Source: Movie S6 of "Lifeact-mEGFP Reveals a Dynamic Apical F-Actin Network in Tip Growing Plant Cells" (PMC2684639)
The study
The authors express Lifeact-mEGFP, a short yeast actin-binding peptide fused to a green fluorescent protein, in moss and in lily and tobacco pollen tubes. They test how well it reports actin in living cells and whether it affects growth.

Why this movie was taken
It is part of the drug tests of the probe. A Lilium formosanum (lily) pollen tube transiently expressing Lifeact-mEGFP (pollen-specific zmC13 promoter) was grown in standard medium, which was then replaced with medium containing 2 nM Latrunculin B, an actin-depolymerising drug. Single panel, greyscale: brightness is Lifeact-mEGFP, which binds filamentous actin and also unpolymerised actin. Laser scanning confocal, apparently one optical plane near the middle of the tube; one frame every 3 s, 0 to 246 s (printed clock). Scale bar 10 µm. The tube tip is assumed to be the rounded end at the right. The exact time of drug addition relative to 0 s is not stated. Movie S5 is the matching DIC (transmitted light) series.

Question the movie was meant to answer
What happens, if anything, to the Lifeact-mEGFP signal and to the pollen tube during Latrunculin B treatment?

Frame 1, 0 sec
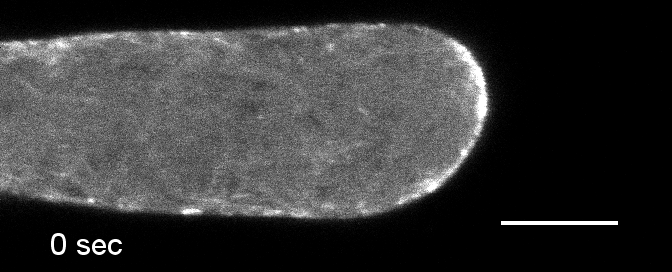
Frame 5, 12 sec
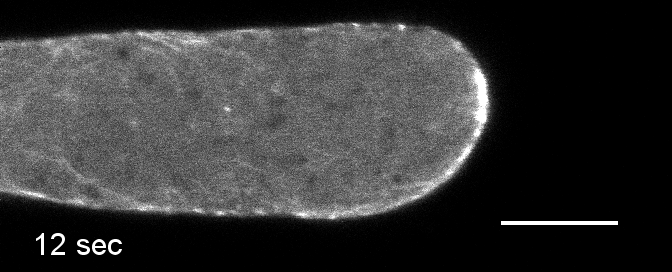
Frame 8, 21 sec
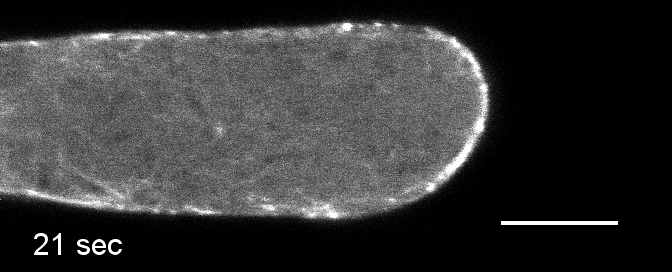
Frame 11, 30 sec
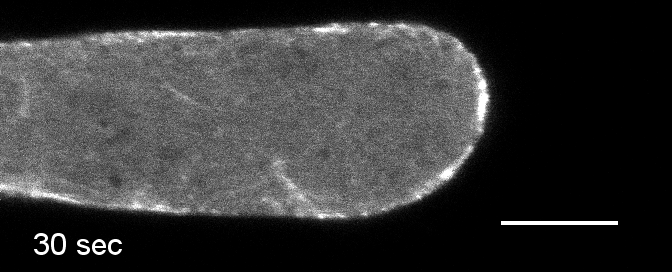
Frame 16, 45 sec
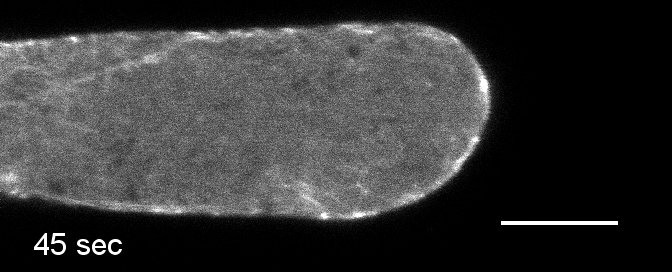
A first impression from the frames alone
Cortical actin is densest at the apex, where a growing tube has least, and it keeps rebuilding during near-arrest. Seen: no distinct subapical fringe in any frame; a cap about 1-1.5 µm thick repeatedly thins (45, 210-240 s) and refills (54, 90, 246 s), with almost no advance of the tip. Established: healthy lily tubes have a subapical fringe and a sparse apex, and Latrunculin B sequesters monomer. Inference: actin assembly may be relocated rather than abolished, for example because apical nucleators remain active when the fringe and vesicle traffic fail. A dense apical cap could also be a consequence of growth arrest, or even act as a barrier to secretion.

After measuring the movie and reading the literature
Drug-stalled pollen tube keeps a wandering apical actin cap
In the one lily pollen tube filmed after a low dose of an actin-blocking drug stopped its growth, a thin actin-probe layer was brighter over the tip than on the sides in 79 of 83 frames, and kept thinning, refilling and shifting sideways, where a growing tube is dimmest.

A growing lily pollen tube keeps its densest cortical actin in a collar, the fringe, several micrometres behind the tip, and little at the extreme apex. The claim is that in this Latrunculin-treated tube the pattern is reversed and the apical layer keeps changing. Tests of cause come first: there is one drug tube, and no calcium, formin, secretion or second actin marker, nor an arrest without an actin drug. Mechanism is therefore inference.

The pattern itself is there. Signal relative to cytoplasm peaks at about 2.1 at the apex and upper shoulder and 1.6-1.7 on the flanks; cap excess beats flank excess in 79 of 83 frames. The single growing lily control shows the reverse, a flank collar near 12 um and a dim apex (mean 0.87), with apex above flank in 0 of 33 frames. Growing tobacco is ambiguous, so I compare only with lily. Growth is about 0.13 against 14 um/min, and less after bead drift.

The cap varies well beyond frame noise, with two clear apex refills, 63-90 s and 171-198 s, and one partial. It is a wandering patch rather than a dome: its brightest point is within 10 um of the tip in 66 of 83 frames but within 5 um in only 38, and for about a minute it sits on the upper shoulder. I found no reliable rhythm and no link to where the outline advances. An early cruder measure failed to find the cap in most frames. Focus, bleaching and repeated frames do not explain it.

The source paper covers part. It reports fringe loss and disorganised, largely cortical filaments. Fig 7C, the same tube before drug, has a dark apex; Fig 7D shows a bright rim round the tip; Fig S1 shows filaments round the dome, against a pure membrane or section artefact. Apical enrichment and turnover are not described.

Known biology suffices. Tip membrane makes actin through formins; high tip calcium or flow to the flank normally keeps the apex sparse. Stopping growth should weaken these controls while a low dose leaves some polymerisation. Whether refilling is new assembly, and whether the drug or the arrest is responsible, cannot be told. High probe expression can also remove the fringe in stalled tubes, though this tube had one before. 'Relocated' assembly is not shown; a 'barrier' is untested.

The most relevant later paper, Rounds 2014, could not be opened and may already show this. Decisive: one tube before, during and after drug, against cyanide or osmotic arrest, with calcium and secretion imaged.

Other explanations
These overlap, so they do not sum to 100. (1) Consequence of growth arrest in general, not of Latrunculin (about 45%; compatible with the account above, differing in cause): for, the calcium/flow models; against, the lily KCN summary reports fringe loss and mentions no apical cap. (2) Probe or expression artefact (about 15%): for, stalled high-expressing tobacco tubes lose the fringe and form actin rings, and a ring is visible here at 102-105 s; against, this tube had a fringe before drug. (3) Probe bound to monomer or membrane, or thicker cortical cytoplasm (about 10%): against, filaments in Fig S1 and uneven wandering. (4) Section or focus effect (about 7%): against, steady outline, weak focus correlation, left-right differences at fixed shape. (5) Recovery from drug (about 10%): time of addition is unstated; against, growth does not resume. (6) Barrier to secretion: untested.

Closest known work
Nearest opened: PMC5371762, lily: LatB and KCN destroy the fringe; high calcium keeps the apex actin-poor. Same species and fringe loss; it reports no apical cap. Left as new: a roving, refilling apical cap in one stalled, LatB-treated lily tube. PMC4287052 (opened): Arabidopsis apical membrane actin turns over or moves to the flank; untreated. PMC6258422 (opened): formin-dependent apical membrane actin; formins stay at the membrane in LatB while actin is lost. PMC7744591 (opened): says membrane-derived apical actin also occurs in lily and tobacco. PMC5540898 (opened): high marker expression gives fringe loss and rings. PMC6321563 (opened): fringe lies 1-5 um behind the apex; no such cap in passages read. NOT openable: PMC4149702 (Rounds 2014, lily fringe), which from memory tests LatB on lily fringe and secretion and may already contain this; PMC2198818.

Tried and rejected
A 1 um band from a loose mask edge missed the visible cap (apex above flank 43% of frames); replaced by edge-normal profiles. There the S2 lower flank is spoiled by the scale bar, and one S3 frame lacks lower-side values. Periodicity: apex autocorrelation is -0.47 at 30 s and 0.36 at 90 s, too few cycles to claim a rhythm; steady rearward sliding not established. Focus, bleaching and duplicate frames tested and not supported as causes. The idea that the cap steers expansion found no support. Literature searches found no direct report of such a cap.

